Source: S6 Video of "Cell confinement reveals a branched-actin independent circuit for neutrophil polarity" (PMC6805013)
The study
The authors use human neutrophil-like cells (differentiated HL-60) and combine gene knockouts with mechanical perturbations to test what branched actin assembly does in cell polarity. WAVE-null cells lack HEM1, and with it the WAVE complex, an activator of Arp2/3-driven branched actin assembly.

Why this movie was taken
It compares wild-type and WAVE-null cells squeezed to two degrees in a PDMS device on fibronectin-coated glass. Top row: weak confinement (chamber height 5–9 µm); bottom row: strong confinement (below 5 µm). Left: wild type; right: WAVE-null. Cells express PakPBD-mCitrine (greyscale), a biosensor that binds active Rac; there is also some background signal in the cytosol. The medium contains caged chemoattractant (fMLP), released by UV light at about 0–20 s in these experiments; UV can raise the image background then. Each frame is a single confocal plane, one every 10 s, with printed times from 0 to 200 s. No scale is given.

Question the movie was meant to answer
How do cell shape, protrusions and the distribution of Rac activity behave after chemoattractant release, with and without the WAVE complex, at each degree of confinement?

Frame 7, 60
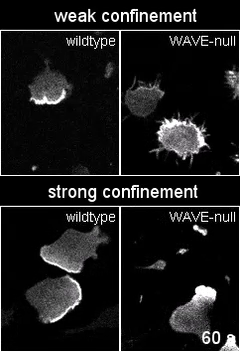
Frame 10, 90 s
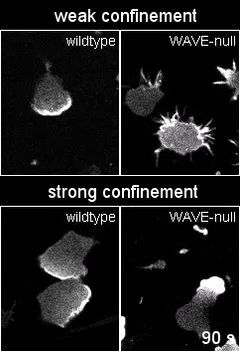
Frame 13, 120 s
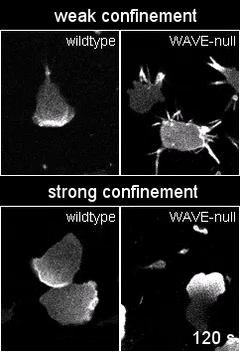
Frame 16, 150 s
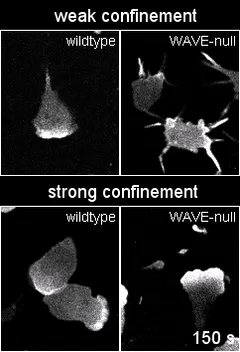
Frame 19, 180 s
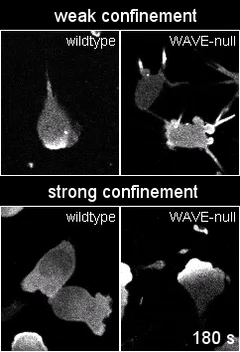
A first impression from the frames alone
PakPBD forms a deep graded zone without WAVE but mostly a thin rim with it. Seen: from 60 s the WAVE-null signal fills the front lobes and grades far back into the body, while the wild-type cells carry mostly a narrow rim, with only shallow shading behind it. Inference: WAVE-dependent actin may confine Rac activity to the edge, for example by organising its activators or local inhibitors. Without it, active Rac may spread over the upper and lower membranes, which lie close to the focal plane in a thin chamber. Alternatives are display saturation in a high expresser, a thicker front, or cytoplasm accumulating forward. The spatial length of the zone is a different question from whether the cell polarises.

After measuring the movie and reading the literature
Deep Rac zone in mutants: mostly display
In this clip a squeezed mutant cell seems to carry a much deeper zone of Rac signal than normal cells, but its front is overexposed and normal cells also have long graded zones behind their edge; across the clips measured only a small, unproven difference is left.

The test that would decide this, a ratio of Rac sensor to a cytosolic or membrane marker in matched dim cells, cannot be run on these movies. What follows is about displayed intensity in few cells.

The first reader saw Rac sensor filling the front of a squeezed WAVE-null cell but hugging the edge in wild type, and suggested that WAVE-driven actin confines active Rac. The contrast is there for part of the movie. From 60 to 150 s, signal above body level falls to half at about 7 um in the one null cell and 3-4 um in two wild-type cells. By 170-200 s wild-type rims have faded into weak broad shading, half-depth 6-8 um.

Much of the drama is display. The null front is clipped, flat near 255 for 2-3 um, and stretching wild-type profiles two- to threefold before clipping gives half-depths of about 5-10 um. A brighter wild-type cell entering the same panel has a near-saturated front grading back through its visible body. Measured only behind the rim and below clipping, the signal halves over 2.0-2.5 um in the S6 null against 3.5-4.0 in its wild-type pair; in other movies, 4.25 and 5.0 um in nulls against 3.5 and 6.5 um in wild type. So the graded tail is not longer without WAVE, although the first 5 um of the S6 null remain hidden by clipping.

Some evidence goes the other way. Measured from the front peak, half-depth is 4.5 um in both S12 wild-type cells, but 5.25 um in the S10 null and 6.5 um in S7 nulls. The direction agrees with S6 at 60-150 s in all 4 wild-type cells and all three null movies measured. Clipping, brightness, height and magnification are unmatched, so I give a true WAVE effect about 20%.

My reading is that both genotypes share a graded Rac-rich front, with a stronger narrow rim in wild-type lamellipodia. Why the rim differs is untested. In Fig 6B one ROCK-inhibited wild-type cell fills a smooth lobe with sensor, so WAVE's presence does not by itself prevent a deep zone.

The paper shows these cells in Fig 5B and reports stronger polarity in confined nulls, bleb-like fronts, higher Rac output without WAVE, and that wild-type polarity needs uncaging. It measures centroid shift and perimeter extent, not inward depth. An extended Rac1 gradient is known in other cells (PMC6240110). What is left as new is only a possible 1-2 um shift.

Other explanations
(1) WAVE/branched actin truly confines active Rac toward the edge: about 20%. For: consistent direction of d50 above; confined ARP2-null cell in Fig 5B also has a filled bright lobe. Against: tail not longer in nulls; deep zones in WT (third S6 cell, late S6, Fig 6B). Needs ratio profiles in matched low expressers; not available.
(2) Thicker front or cytoplasm moved forward: about 10%. For: single plane, no cytosolic image shown. Against: height capped below 5 um; null body falls from about 70 to 25 as the front brightens, as sensor redistribution could give. CellTracker Red was recorded but used for masks only, so untested.
(3) Protrusion mode alone, without clipping: about 5%. For: confined null fronts are bleb-like (Fig 6A). Against as sole cause: ROCK-inhibited WT also fills a lobe.
(4) UV background, drift, bleaching: under 2%; UV affects frames 2-3, the effect is at frame 7 on.

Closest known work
Nearest opened: PMC6805013 (source, opened): same cells, stronger Rac polarity and bleb-like fronts in confined nulls; no inward depth. PMC6240110 (passages opened): active Rac1 normally forms an extended gradient peaking microns behind the edge, modelled with a 10 um GEF decay length and front GAP beta2-chimaerin, not set directly by diffusion or actin flow; different cells, no WAVE loss. Abstract only: PMC6926487, WASP restricts active Rac to the front in Dictyostelium; PMC10553818, local Rac negative feedback in HL-60; PMC13364714, Rac1-GTP at the rear of confined leader blebs. Left as new: only the unproven possibility that peak-referenced Rac depth is about 1-2 um greater without WAVE.

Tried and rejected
The first S12 segmentation merged neighbours and the scale bar and was redone. Frame-cut and merged cells were excluded. The idea that the gap disappears outside S6, in my first draft, was too strong: with more frames it shrinks but keeps its sign. A mask-threshold explanation was tested and rejected: the S6 null tail is alike at both thresholds. UV, drift and bleaching rejected. Searches for WAVE or Arp2/3 setting Rac zone depth found no direct match.

